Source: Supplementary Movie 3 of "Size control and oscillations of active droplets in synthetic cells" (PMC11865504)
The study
A cell-free synthetic system. A carbodiimide fuel (DIC) converts a soluble peptide, AcF(RG)3D-OH, into a short-lived activated form (half-life about a minute) that can form complex coacervate droplets with the polyanion polystyrene sulfonate (PSS). The authors test how continuous fuelling affects such droplets, in bulk layers and in water-in-oil synthetic cells.

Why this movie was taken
It is a bulk experiment, not in a synthetic cell. 14 mM peptide and 15 mM PSS in 200 mM MES buffer, pH 5.3, are set in a layer of 0.5% w/v agarose about 1 mm thick, the gel being intended to suppress droplet fusion and sedimentation. DIC is layered on top and imaging starts immediately. The dye sulforhodamine B (0.2 µM) labels droplets; signal is shown in false colour on dark blue, from purple to orange-yellow. Single panel, XY view: confocal Z-projection of a 6 µm thick slab (0.36 µm steps), one frame every 30 s, clock 00:00 to 59:30 min. Scale bar 5 µm. The white square is not explained.

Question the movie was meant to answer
How do the number and size of droplets in the gel behave over time under continuous fuel supply?

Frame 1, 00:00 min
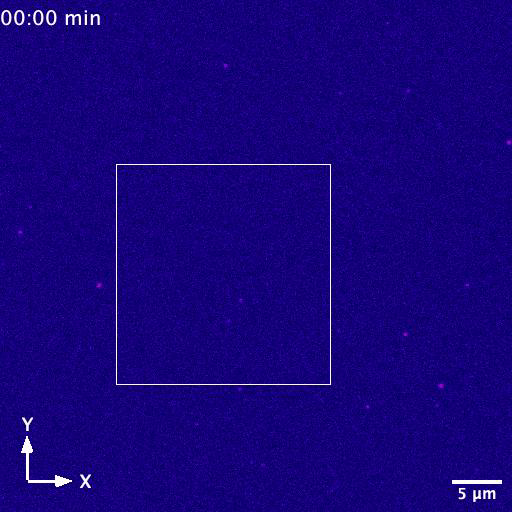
The system is a fuel-driven chemical cycle that builds and dismantles droplets. At pH 5.3 the peptide's three arginines are positively charged, but the aspartate end carries two carboxylates that weaken its net charge. In related peptide systems, DIC joins these into a cyclic anhydride, removing both negative charges. The activated peptide, now about +3, binds PSS strongly enough to form coacervate droplets. Water hydrolyses it back within minutes, so droplets last only while DIC replaces what is lost. Here DIC must dissolve and diffuse down through the agarose, which should take roughly minutes to tens of minutes across 1 mm. The experiment asks whether sustained activation keeps many droplets, enlarges a few, or reaches a steady size and number, with fusion and settling restrained by the gel.

At this moment the slab is essentially unassembled. Sulforhodamine B gives a low, nearly even signal, as expected while peptide and PSS remain dissolved and the dye has no dense phase to enter. Only a dozen or two sparse, faint puncta stand out, all well below a micrometre and near the resolution limit. They may be the first droplets, if some fuel has already arrived, or fuel-independent peptide–PSS or dye aggregates; one frame cannot distinguish these.

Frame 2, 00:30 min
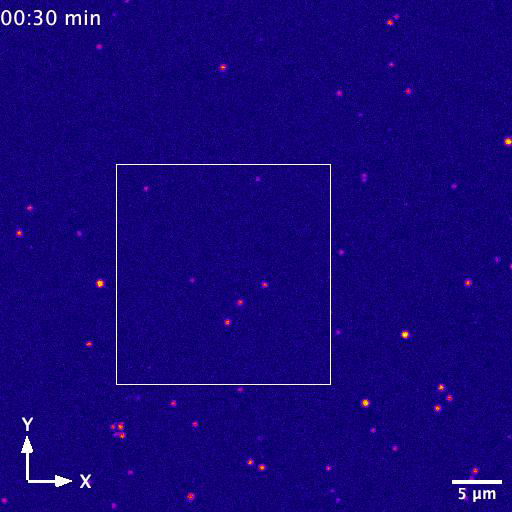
Fuel has reached this slab, and the peptide and PSS are now condensing by both nucleation and growth. Nearly all the faint puncta seen at the start are still in almost the same places but much brighter, which favours nascent droplets over inert aggregates, though some may have been pre-existing specks that seeded condensation. Dozens of new puncta have joined them, roughly tripling the count. Activation is probably outpacing hydrolysis, leaving the solution supersaturated with activated peptide.

Because established droplets brighten without moving together, they appear to grow mainly by taking up peptide and PSS from solution rather than by fusing. The brightest are mostly early ones, as expected from a head start. A few neighbours sit in tight groups yet remain separate, though the projection could overlay droplets at different depths.

A response within 30 s suggests the slab lies near the DIC, or that fuel arrived before clock zero; my full-thickness diffusion estimate was too slow for this position.

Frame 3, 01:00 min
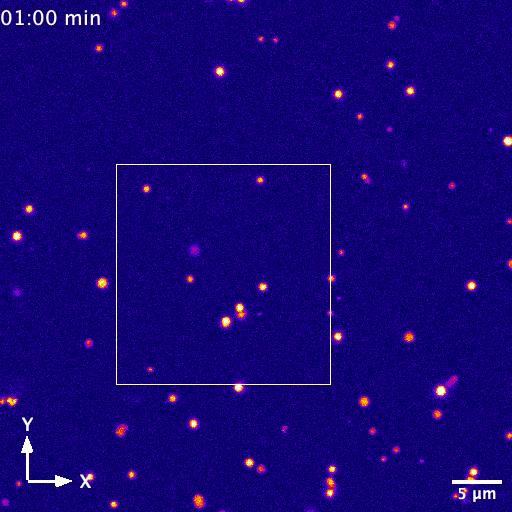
The system has shifted from mostly making new droplets to mostly enlarging those it has, which suggests fuel still activates peptide faster than hydrolysis removes it. Most droplets seen at 00:30 remain close to their places and are broader, with a typical apparent diameter near 0.7 µm and the largest about 1 µm. New ones also appear, but the count rises only modestly, as expected if growing droplets draw down the peptide and PSS available for nucleation.

Brightness is a poor guide to which droplets lead. Several of the faintest now rank among the brightest, while some early bright ones have dimmed even as they broadened. Broadening argues against loss of material, so the imaging signal probably fell partway through this Z-stack, leaving droplets in one part of the depth looking dimmer. Width is the safer measure of growth here.

Fusion probably now contributes as well. A tight cluster has become one broad, irregular body, and a neighbouring pair now touches. In a former trio, one member became very bright as another vanished from its place, leaving a faint streak nearby, so merging or movement could explain it. Other close neighbours remain separate. The gel therefore seems to limit contact without entirely preventing local motion.

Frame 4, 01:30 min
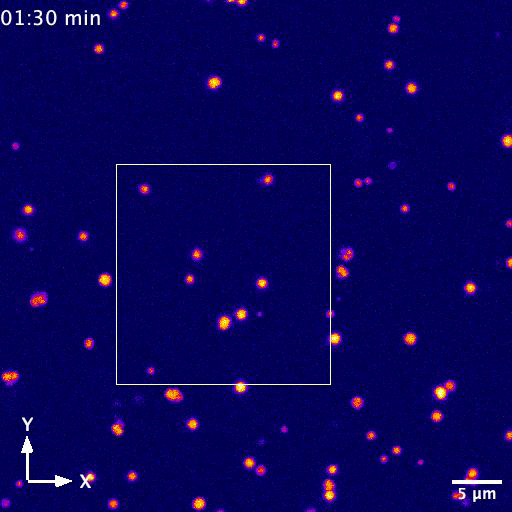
The system is now coarsening as well as growing: droplets broaden, typically from about 0.7 to 0.8 µm in apparent diameter, and some merge, while nucleation adds little, so the count stays roughly level. The clearest probable fusion is the touching pair near the centre, replaced by one rounder, larger body; a third droplet beside it remains separate. Such rounding fits a liquid whose interfacial tension restores a compact shape. Several elongated bodies may be mid-fusion, though movement during the Z-stack could also stretch them.

Mobility is uneven. One bright droplet shifted by over 1 µm while most barely moved, suggesting that some sit in looser agarose pockets. The streak beside the former trio is now a round droplet touching its bright neighbour, favouring movement over the merger I considered. The stacked three at the bottom still resist fusion.

The surrounding solution loses about a third of its signal in this one step, and the brightest cores dim with it, while droplets already dimmed at 01:00 do not dim again. An abrupt fall in illumination or detection that began during the previous stack fits this best, so the dimming need not mean dye uptake, bleaching or dilution, and width remains safer than brightness for judging growth.

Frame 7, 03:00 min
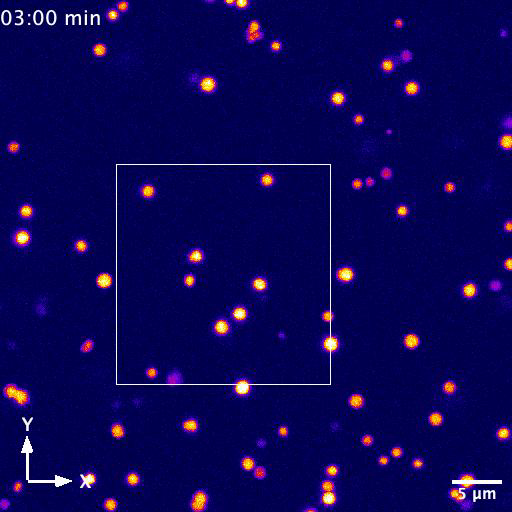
Growth now dominates: the anchored droplets keep taking up peptide and PSS, while the total stays roughly level and nucleation adds little. Isolated droplets, including small ones in the square, become brighter and broader in place without visible contact, so activation probably still exceeds hydrolysis here. Their typical apparent diameter rises from about 0.8 to 1.0 µm since 01:30, roughly a doubling of volume.

Fusion remains occasional. The pair just right of the square closes up by 02:00 and gives way to one round, bright body by 02:30, probably a merger. The droplet on the square's right edge is joined by a partner at 02:00 and is a single bright body at 02:30, probably another. The two central neighbours and the stacked three at the bottom stay separate.

A mobile minority wanders through the gel. Left of the square, one body disappears, returns as a touching cluster, then fades to a blur; another near the lower edge shifts and fades similarly. These droplets probably leave the imaged depth rather than dissolve. I should temper my reading of elongated bodies as mid-fusion: the two-lobed one at lower left becomes compact, then two-lobed again, so rotation or movement during the Z-stack fits better.

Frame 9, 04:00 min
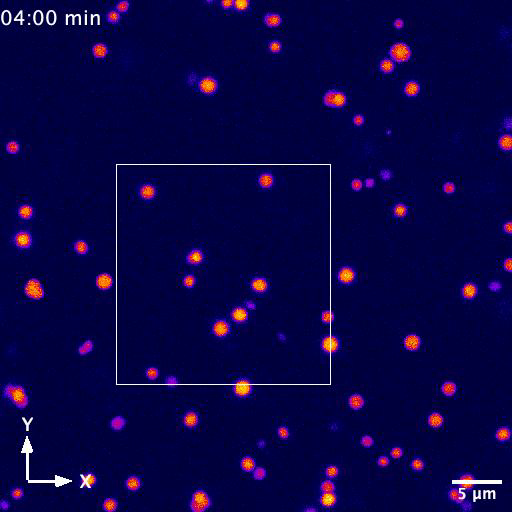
Anchored droplets are still growing: over this minute their apparent diameter rises by about 10%, which is roughly a third more volume, so activation probably still outpaces hydrolysis. The population holds its number while mobile droplets meet. Cores and the surrounding solution both lose about 30% of their signal, some droplets at 03:30 and the rest at 04:00, with few dimming twice. Because droplets widen meanwhile, this is not dissolution; a single fall in illumination or detection partway through the 03:30 Z-stack fits better than bleaching or dye dilution.

The blurred body left of the square re-emerges as a large, slightly irregular droplet, supporting my view that it had left the imaged depth. At upper right, a faint neighbour becomes a droplet about 2 µm across within 30 s, too abrupt for uptake alone: it probably drifted into the slab already large. Another body arrives beside an anchored droplet and overlaps it, though contact is uncertain in projection.

The lobed cluster near the top moves about 2 µm and compacts into an oval. Fusion is plausible, but rotation could look similar. The central neighbours and the stacked three remain separate, so the gel still limits encounters.

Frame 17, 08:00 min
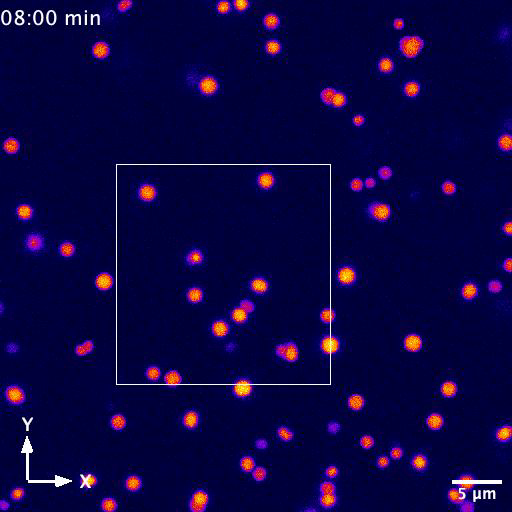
The droplets keep growing but are now slowing toward a plateau: anchored ones widen from about 1.1 to 1.25 µm in apparent diameter over these four minutes, much of it by 06:00, and few shrink, so activation probably still exceeds hydrolysis, by a narrowing margin. The droplet number stays roughly level with no new burst of nucleation, as expected if existing droplets absorb newly activated peptide. Several dim droplets, including the one beside the central neighbours, brighten gradually in place; uptake fits, though slow movement into the slab could look similar.

Mobility is intermittent. A small droplet in the square shifts about 1.5 µm by 05:30, then stays put, as if moving between gel pockets. Larger bodies come and go: one fades from the left edge, while another enters the square by 06:30 and becomes two-lobed, probably from another depth.

Contact does not ensure fusion. The overlapping pair near the top resolves into two droplets, and a body right of the square looks round at 06:30 but elongated again by 07:30, favouring rotation over completed merging. The stacked three still persist.

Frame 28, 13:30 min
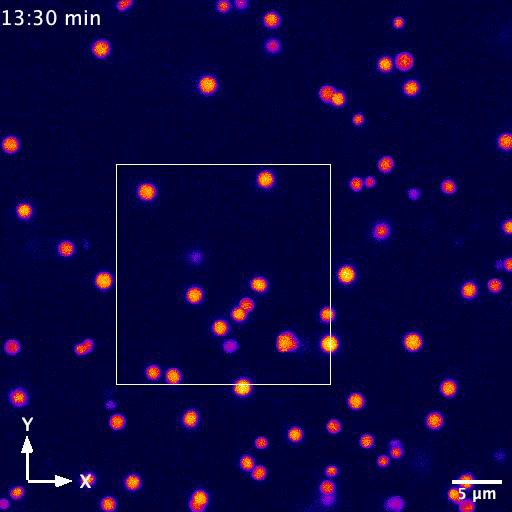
The droplets have settled into a near-steady state: anchored ones keep almost the same width, about 1.25 µm, their number stays roughly level, and no new burst of nucleation appears. Activated peptide hydrolyses within minutes, yet most droplets are neither growing nor shrinking visibly, so activation probably now roughly balances loss here.

The droplets have also become more alike. Since 03:00 the smaller ones have grown proportionally more than the larger, including late starters, so the relative spread of widths has fallen from about 17% to 12%. That is the reverse of Ostwald ripening and suggests that uptake and hydrolysis set a common size.

Several dim droplets brighten in place, such as the one below the central neighbours, while others fade, including one in the square's left half and the lowest of the stacked three. Opposite changes side by side suggest slow drift in depth, which weakens my earlier reading of gradual brightening as uptake.

Mobile droplets still change shape reversibly. The body in the square elongates into several lobes at 09:00, then becomes compact by 12:30. The one right of it turns from two-lobed to a single, dimmer droplet by 13:30; fusion would not shrink it, so a partner probably left the slab. The upper-right cluster moves about 1.5 µm and rounds up, where fusion or rotation remains possible. Fixed touching pairs still do not merge.

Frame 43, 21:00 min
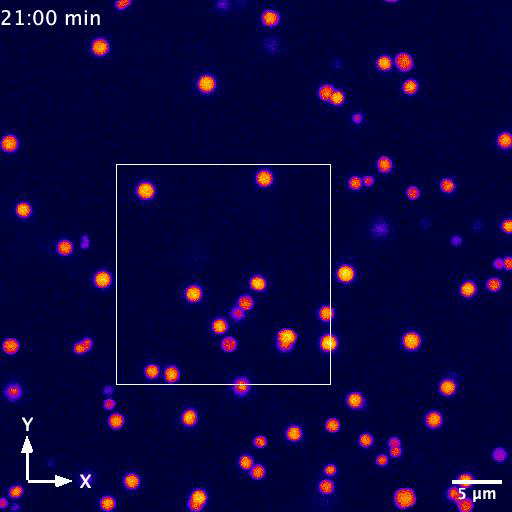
The droplets are holding a steady state: anchored ones keep nearly the same width, so activation probably still matches hydrolysis. Small droplets persist beside larger ones, as in the unequal pair just right of the square, so Ostwald ripening is not evident here. Continuous turnover can suppress ripening in theory, but slow exchange would look the same.

The apparent gains and losses look like depth changes. The droplet right of the square fades to a broad blur rather than shrinking, supporting my view that it was leaving the slab. The lower of the central touching pair and the droplet on the square's lower edge fade too, while the one below that pair and others near the right edge brighten. Slow drift of the gel relative to the imaged slab could cause both.

The body in the square alternates between several lobes and compact forms without travelling far, and is still lobed. It is probably a group of unfused droplets tumbling in a gel pocket. Fixed pairs stay separate too, so contact alone rarely leads to fusion here.

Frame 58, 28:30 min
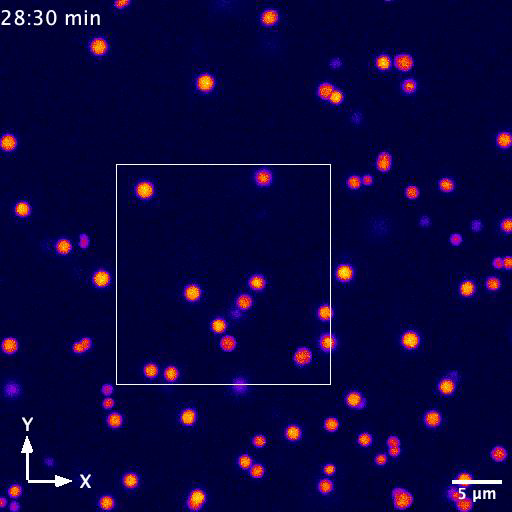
The system is still holding its steady state: anchored droplets, small ones included, keep nearly the same width over 7.5 minutes, and their number stays roughly level. With an activated peptide that lasts about a minute, this points to continued DIC supply matching hydrolysis, although slower hydrolysis inside the droplets could help.

The clearest event is a failed fusion. The lobed body in the square drifts toward the droplet on the square's right edge, appears to touch it by 25:00, then separates and ends up over 2 µm from its start. Contact in projection may not be true contact. This excursion corrects my picture of it tumbling within one gel pocket. It elongates again at 27:00 but looks compact at 28:30, so rotation still fits better than merging. Another droplet, above the unequal pair, likewise alternates between round and elongated.

Some dim droplets brighten while others fade, and the blur right of the square nearly vanishes, again suggesting depth drift rather than growth or dissolution.

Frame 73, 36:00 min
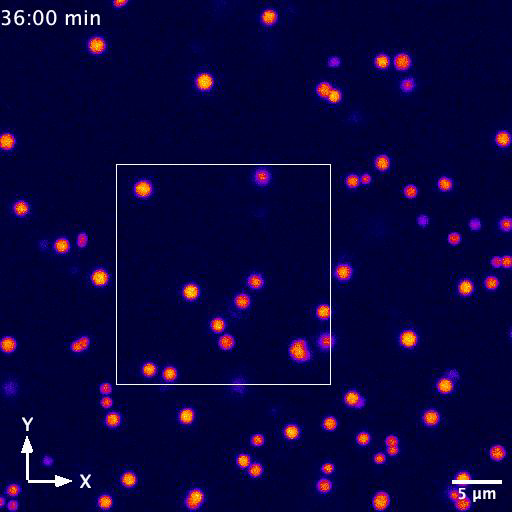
The droplets are holding close to steady state, with similar numbers and anchored droplets only about 3% narrower than at 28:30, so peptide activation probably still nearly balances hydrolysis here.

The mobile body in the square almost vanishes at 29:00 to 29:30, leaving a small, dim blur, then is back as a bright, elongated body at 30:00. That is too quick for dissolution and regrowth, so it probably left the imaged depth and returned. It looks more compact by 32:00, touches its right-edge neighbour in projection at 33:30, then withdraws and is lobed again. Its repeated lobing fits a tumbling cluster of unfused droplets. That neighbour dims but keeps its place, and the dimming began before this contact, so depth drift explains it better than material transfer.

The lobed body at the bottom edge shifts about 2 µm early on and becomes rounder, while the droplet above the unequal pair also turns round. Slow fusion is possible, but so is rotation, since the latter has alternated before.

Nearly all droplets share a small lateral shift, about 0.2 µm, which supports gel or stage drift. A vertical component would explain the mixed dimming and brightening.

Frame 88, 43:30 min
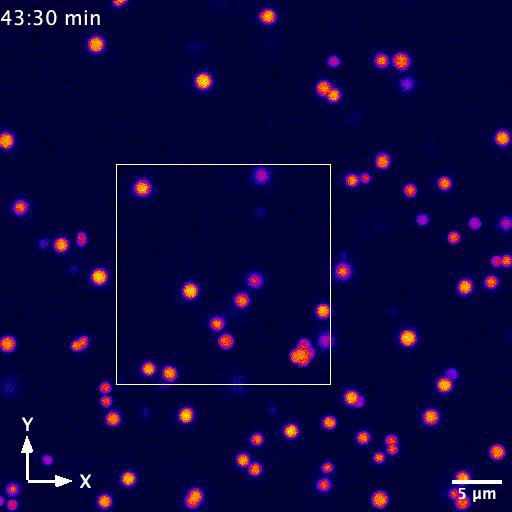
The droplets remain close to steady state. Anchored ones, small ones included, keep nearly the same width and number over this interval, so DIC supply probably still roughly offsets hydrolysis after more than 40 minutes. Small losses have nevertheless added up: droplets that stayed bright are about 6% narrower than at 13:30, the larger ones most, so loss may slightly exceed supply, or the largest may still be relaxing toward a common size.

The mobile body in the square now reveals its makeup. It opens into separate lobes by 40:00, beside its right-edge neighbour in projection, closes into one mass at 41:00, opens again at 42:00, and shows about three lobes at 43:30. This is the best evidence yet for a cluster of unfused droplets that rearranges as it tumbles. Its members stay together without merging, perhaps through weak adhesion or confinement in a shared gel space. In the study's companion movie without gel, droplets of the same composition merge and enlarge, so agarose between them is a likelier barrier than surface charge or viscosity alone.

The droplet above the unequal pair elongates from 37:00, looks two-lobed at 40:00, then turns round again, so its roundness at 36:00 was probably rotation, not slow fusion.

Droplets share another lateral shift of about 0.1 µm while some dim and others brighten, consistent with continuing drift.

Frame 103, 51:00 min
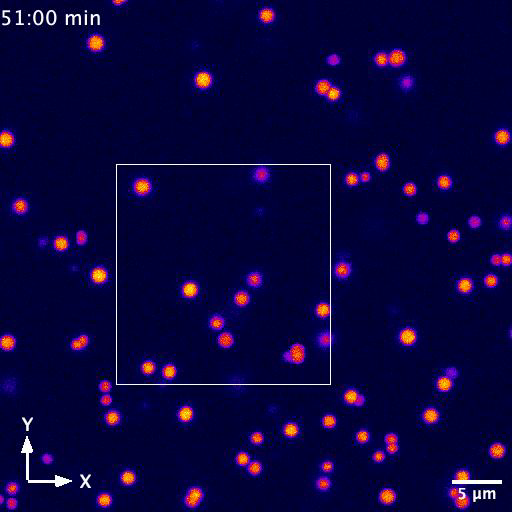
The droplets are still in steady state after 51 minutes: anchored ones, small ones included, keep nearly the same width and number, so DIC supply probably still matches hydrolysis. If fuel were running out, droplets built from an activated peptide this short-lived should shrink at a growing rate; instead the slow narrowing seen since 13:30 has nearly stopped over this interval.

The mobile cluster in the square keeps rearranging without rounding up. It looks smaller at 47:00, spreads into a broad, lobed mass overlapping its right-edge neighbour at 48:30, then withdraws, ending as a bright body with a small, dim lobe. Its apparent size falls and recovers too quickly for dissolution and regrowth, so tumbling partly out of the imaged depth fits better.

Other droplets move within the gel too. At upper right, the larger of a pair jumps about 0.6 µm between 49:00 and 49:30 and now appears to touch its partner, with no merger so far, while one near the bottom edge moves almost 1 µm. Coarsening therefore remains limited even where droplets meet.

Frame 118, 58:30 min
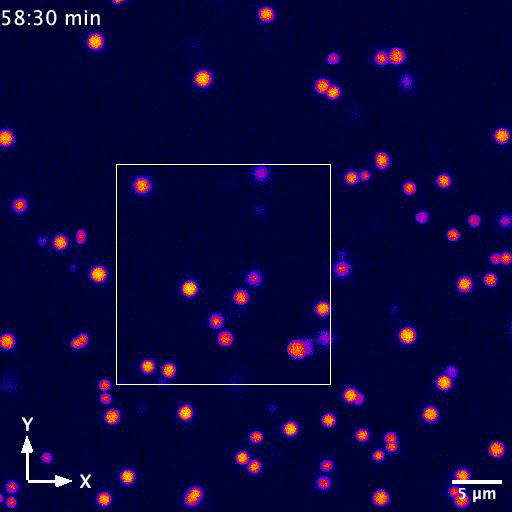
The droplets are still in steady state at nearly an hour: anchored ones, small ones included, keep almost the same width and number, with no visible burst of nucleation. DIC supply therefore probably still replaces what hydrolysis removes. After the fast nucleation and growth of the first minutes, the population has neither dissolved nor coarsened much.

The mobile cluster in the square again tests fusion. It is lobed at 53:30, overlaps its right-edge neighbour in projection at 55:00, then withdraws and looks like one compact droplet at 56:00. A dim lobe reappears by 57:00 and a broad one by 58:30, so the compact stage was not a completed merger; its partners probably lay behind it or outside the imaged depth.

The touching pair at upper right stays separate after 7.5 more minutes. One droplet near the bottom edge hops about 0.7 µm between 53:30 and 54:00, then stays put, consistent with intermittent movement between gel pockets. Two elongated bodies look smoother, where slow coalescence or rotation remains possible.

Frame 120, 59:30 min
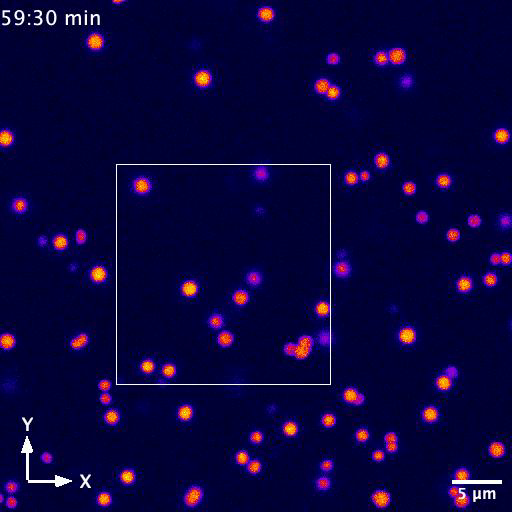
The droplets end the hour in steady state: over this minute, anchored ones, large and small, keep their places, width and number. Continued DIC activation balancing hydrolysis remains the likeliest cause, though this movie has no fuel-free comparison, so slow hydrolysis inside the droplets could also help preserve them.

The mobile cluster in the square keeps rearranging. Its bright body and dim lobe become two comparably bright, joined lobes by 59:00, then about three by 59:30, as at 43:30. The dim partner was therefore probably just deeper or shallower, and tumbling brought it into the slab. At least three droplets appear to have stayed together for some 16 minutes without rounding into one. The touching pair at upper right and the two elongated bodies show no completed fusion either.

The movie's answer is thus a quick burst of nucleation, about ten minutes of slowing growth in which small droplets catch up with larger ones, then a stable number and a nearly stable, fairly uniform size, only about 7% narrower at the end than at 13:30. The gel limits encounters, and contact itself rarely leads to fusion.

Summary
DIC turns the soluble peptide into a short-lived form that binds PSS, probably by masking its negative aspartate end; for closely related conditions the charge is reported to rise from +1 to +3 (PMC9828839). The resulting droplets concentrate sulforhodamine B. Hydrolysis returns the peptide to solution, so lasting droplets should need continued activation.

At 00:00 only a dozen or two faint puncta stood out. By 00:30 most had brightened in place and the count had roughly tripled. Growth then took over from nucleation, with a few probable fusions between 01:00 and 03:00. By 03:00 several dozen droplets, typically about 1 µm wide at half brightness, filled the slab. Anchored ones kept growing, to about 1.25 µm by 08:00, roughly doubling in volume after 03:00, and small ones gained proportionally most. From 13:30 to 59:30 number stayed level near 70, while bright anchored droplets narrowed by only about 7%, mostly before 43:30. The likeliest cause of this persistence is activation balancing hydrolysis, though slow hydrolysis inside droplets could contribute. Mobile droplets entered, left and met, but rarely merged. The stepwise dimming at 01:00–01:30 and 03:30–04:00 hit droplets and solution alike and is probably a change in illumination or detection. Later fading is confined to droplets from one part of the slab's depth, which fits depth drift better than dissolution.

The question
Droplet number rises within the first two minutes or so, then stays roughly level. Size rises over about ten minutes and then nearly plateaus, without progressive coarsening or loss. Droplets also converge: the relative spread of widths falls from about 17% at 03:00 to 12% at 13:30, and later the larger ones narrow slightly more. For this descriptive question the answer is fairly clear.

The study's companion movies help with the mechanism. Without gel, droplets under DIC enlarge from a median near 3 µm to 5–6 µm, some to about 20 µm, as their number falls by more than half, so the gel evidently prevents most coarsening. When larger droplets were made first and then set in gel, they shrank from a median of about 2.3 to 1.35 µm and their spread halved. Small droplets growing and large ones shrinking toward a similar size points to size control by turnover, not simply arrested growth. No movie here removes DIC, so fuel dependence is still inferred. Counts come from a projected 6 µm slab, which misses droplets below the resolution limit, and widths near 1 µm are inflated by optical blur.

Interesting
First, touching droplets often fail to merge. The cluster in the square still shows about three lobes at 43:30 and 59:30, and an elongated body to its left persists from 03:00. Similar gel-free droplets do fuse, so agarose films or separation in depth are likelier than surface charge or high viscosity alone. I am fairly confident of the persistence, less of true contact. Full 3D stacks, FRAP and varied agarose would test this.

Second, late and small droplets catch up with early ones instead of being consumed, the reverse of Ostwald ripening. Some stay smaller, as in the unequal pair right of the square, so convergence is incomplete. Some coacervates resist ripening even without fuel turnover (PMC8217494), but that alone would not make large droplets shrink. Stopping DIC and tracking radii, alongside FRAP of labelled peptide, could test whether turnover sets the size.

Third, wandering seems to wane: only about 60% of droplets could be followed from 03:00 to 13:30, against over 90% from 43:30 to 58:30. Growing droplets may wedge in gel pores, or the gel may settle. I am moderately confident. Tracking inert beads and droplets at several agarose concentrations would test this.

